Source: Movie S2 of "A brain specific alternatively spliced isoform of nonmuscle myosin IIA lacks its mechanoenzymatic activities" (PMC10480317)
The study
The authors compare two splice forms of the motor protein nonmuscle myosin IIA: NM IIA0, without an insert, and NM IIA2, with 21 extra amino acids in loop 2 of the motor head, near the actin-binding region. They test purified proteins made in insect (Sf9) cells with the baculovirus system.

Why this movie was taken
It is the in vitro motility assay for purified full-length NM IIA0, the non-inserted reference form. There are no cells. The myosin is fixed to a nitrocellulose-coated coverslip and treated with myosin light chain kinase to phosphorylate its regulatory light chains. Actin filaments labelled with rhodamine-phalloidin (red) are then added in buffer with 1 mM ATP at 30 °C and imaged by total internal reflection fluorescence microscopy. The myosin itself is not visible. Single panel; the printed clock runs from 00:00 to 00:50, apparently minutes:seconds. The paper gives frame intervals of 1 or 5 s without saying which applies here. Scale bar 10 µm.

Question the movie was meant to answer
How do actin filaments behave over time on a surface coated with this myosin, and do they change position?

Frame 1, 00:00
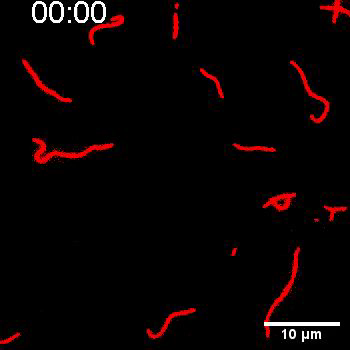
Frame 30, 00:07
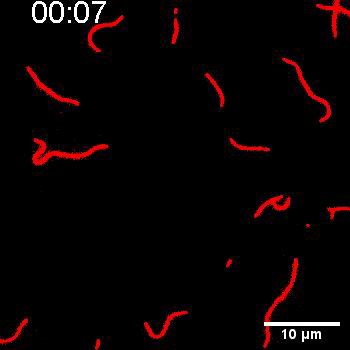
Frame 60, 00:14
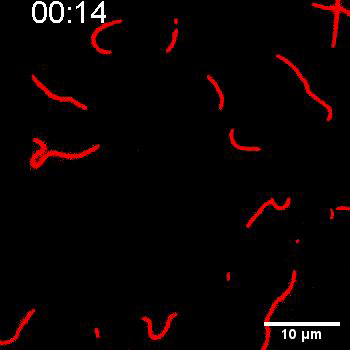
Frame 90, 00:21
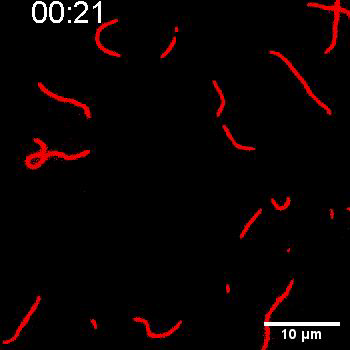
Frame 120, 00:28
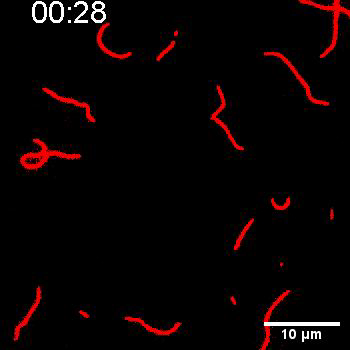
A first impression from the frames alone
A fragment and the filament ahead of it share one unusually slow speed, as if joined. Seen: the fragment stays within roughly 0.5-1 µm of the filament's rear for the whole movie, and both turn onto the same new heading. By my estimate each covers only about 5-6 µm in 50 s (about 0.11 µm/s), and both are slower in the second half. Isolated submicron fragments elsewhere glide at about 0.2 µm/s or more for much of the movie. Inference: a fragment gliding on its own should have closed the gap or drifted off line, so the shared slow pace favours a mechanical link. That could be an unlabelled or dim actin stretch, or a myosin filament bridging two pieces. Two pieces of a severed filament on the same slow motor track would explain it less directly.

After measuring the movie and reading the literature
Speck and filament glide as one piece
In one case, a tiny bright speck follows a gliding actin filament at an unchanging distance through every speed-up, slow-down and bend, so the two are linked, most likely as one filament with a short stretch that does not show up.

In a gliding assay, each actin filament is pushed by many fixed motors, and its speed changes from place to place. Two separate pieces therefore should not keep step. Near the top of this movie a 3.4 µm filament is followed by a submicron speck, and these two do.

What could not be tested comes first. These files are compressed and clipped to black, so the identity of the link is untested. The one possible check, dim signal in the gap, found none.

The observation holds for one pair. Over 51 images the speck stayed 1.19 µm behind the filament's rear with an SD of 0.058 µm, no more than the scatter in the filament's own length. Both covered 5.64 µm of path. They sped up together at 5-10 s, from about 0.07 to 0.26 µm/s, and slowed together. Their 3-s speeds correlate at 0.89, against at most 0.30 for time-shifted copies, though only 0.65 at noisy 1-s steps. The gap did not change with speed. Other objects did not share the burst.

Of six genuine close pairs in the movie, only this one stayed together; five separated. One was a filament that broke, its gap growing from 0.24 to 6.33 µm. So the measurement detects separation. A separate follower with a fixed delay would give a gap SD of 0.23-0.37 µm; instead the delay ranged from 4 to 16 s while distance stayed fixed.

One part of the first reading fails: the pair is not unusually slow. It sits mid-range among long filaments, although most free specks are faster.

A mechanical link is therefore well supported, and it behaves like a rod. The ordinary candidate is actin that does not show. The Methods add 5 µM unlabelled F-actin before the labelled actin, a known blocking step, and rhodamine-phalloidin labelling can be patchy on a submicron scale. This movie cannot choose between them. A single myosin filament, about 0.3 µm (established knowledge), seems too short for 0.59-0.83 µm, but at the lowest threshold the dark stretch is only 0.29 µm, so this argument is soft.

No second example was found in five other movies, but only one has substantial gliding. The paper's two motility figures plot speeds only, and neither the passages read nor the supplement mention it. The frame interval is disputed, 1 or 2 s, so absolute speeds may be halved; the link argument is unaffected.

This is one well-measured example of probable incomplete labelling. Its lesson is modest: a speck beside a filament may not be a separate filament when speeds are counted.

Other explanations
1. Two severed pieces gliding independently on one track (about 5%). FOR: same path; the speed correlation has a side peak near ±11 s (0.73-0.74). AGAINST: that peak is almost symmetric, so it is the bursts' own spacing; a follower replaying the rear's motion 5-12 s later would give a gap SD of 0.23-0.37 µm, not 0.058, and the real delay ranged from 4 to 16 s. A true break opened from 0.24 to 6.33 µm.
2. Myosin or an aggregate bridging two actin pieces (about 7%). FOR: full-length motor that can form filaments; no actin seen in the gap. AGAINST: gap 0.59 µm at mid-threshold, 0.83 at a strict one, but only 0.29 at the lowest, so the length argument depends on threshold. A single bipolar filament is about 0.3 µm (established knowledge). Active heads should slip (inference).
3. Part of a continuous filament lifted out of the evanescent field (about 4%). It should not stay at one material point for 5.6 µm (inference); not tested.
4. Drift, shared stage motion or display artefact (about 1%). Others do not share the motion. Clipping can hide a dim stretch, not create co-motion.

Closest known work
Nearest: PMC12305204 (opened by passages): rhodamine-phalloidin actin shows submicron bright and dark regions, stronger with substoichiometric label. Same: uneven label on continuous filaments. Different: passages read show mottling, not gliding or a full break. 
PMC6494787 (opened): non-fluorescent blocking actin before labelled actin in motility assays. Same protocol step; no annealing with labelled filaments was found with the search words.
PMC7948409 (opened): myosin force and gelsolin sever gliding filaments; it describes the severed-pieces rival.
PMC10480317 (source, opened): does not mention it.
Left as new: only a measured example, 1 pair, of a bright-dark-bright filament gliding as a unit. Searches covered titles and abstracts only. End-to-end annealing of actin is established knowledge.

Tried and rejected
A check's gap-intensity profile sampled the wrong place (missing 135-px offset); redone in a check. Its speed correlations use differences only and are unaffected. A check's Movie S1 pair search picked up scale-bar text; redone without it in a check. A check's pair 12-15 is excluded as a scale-bar cut, judged from position, not tested separately. Rejected: shared drift, fixed-delay follower, ordinary independent gliding. Not testable: raw gap intensity, true frame interval, identity of the link.

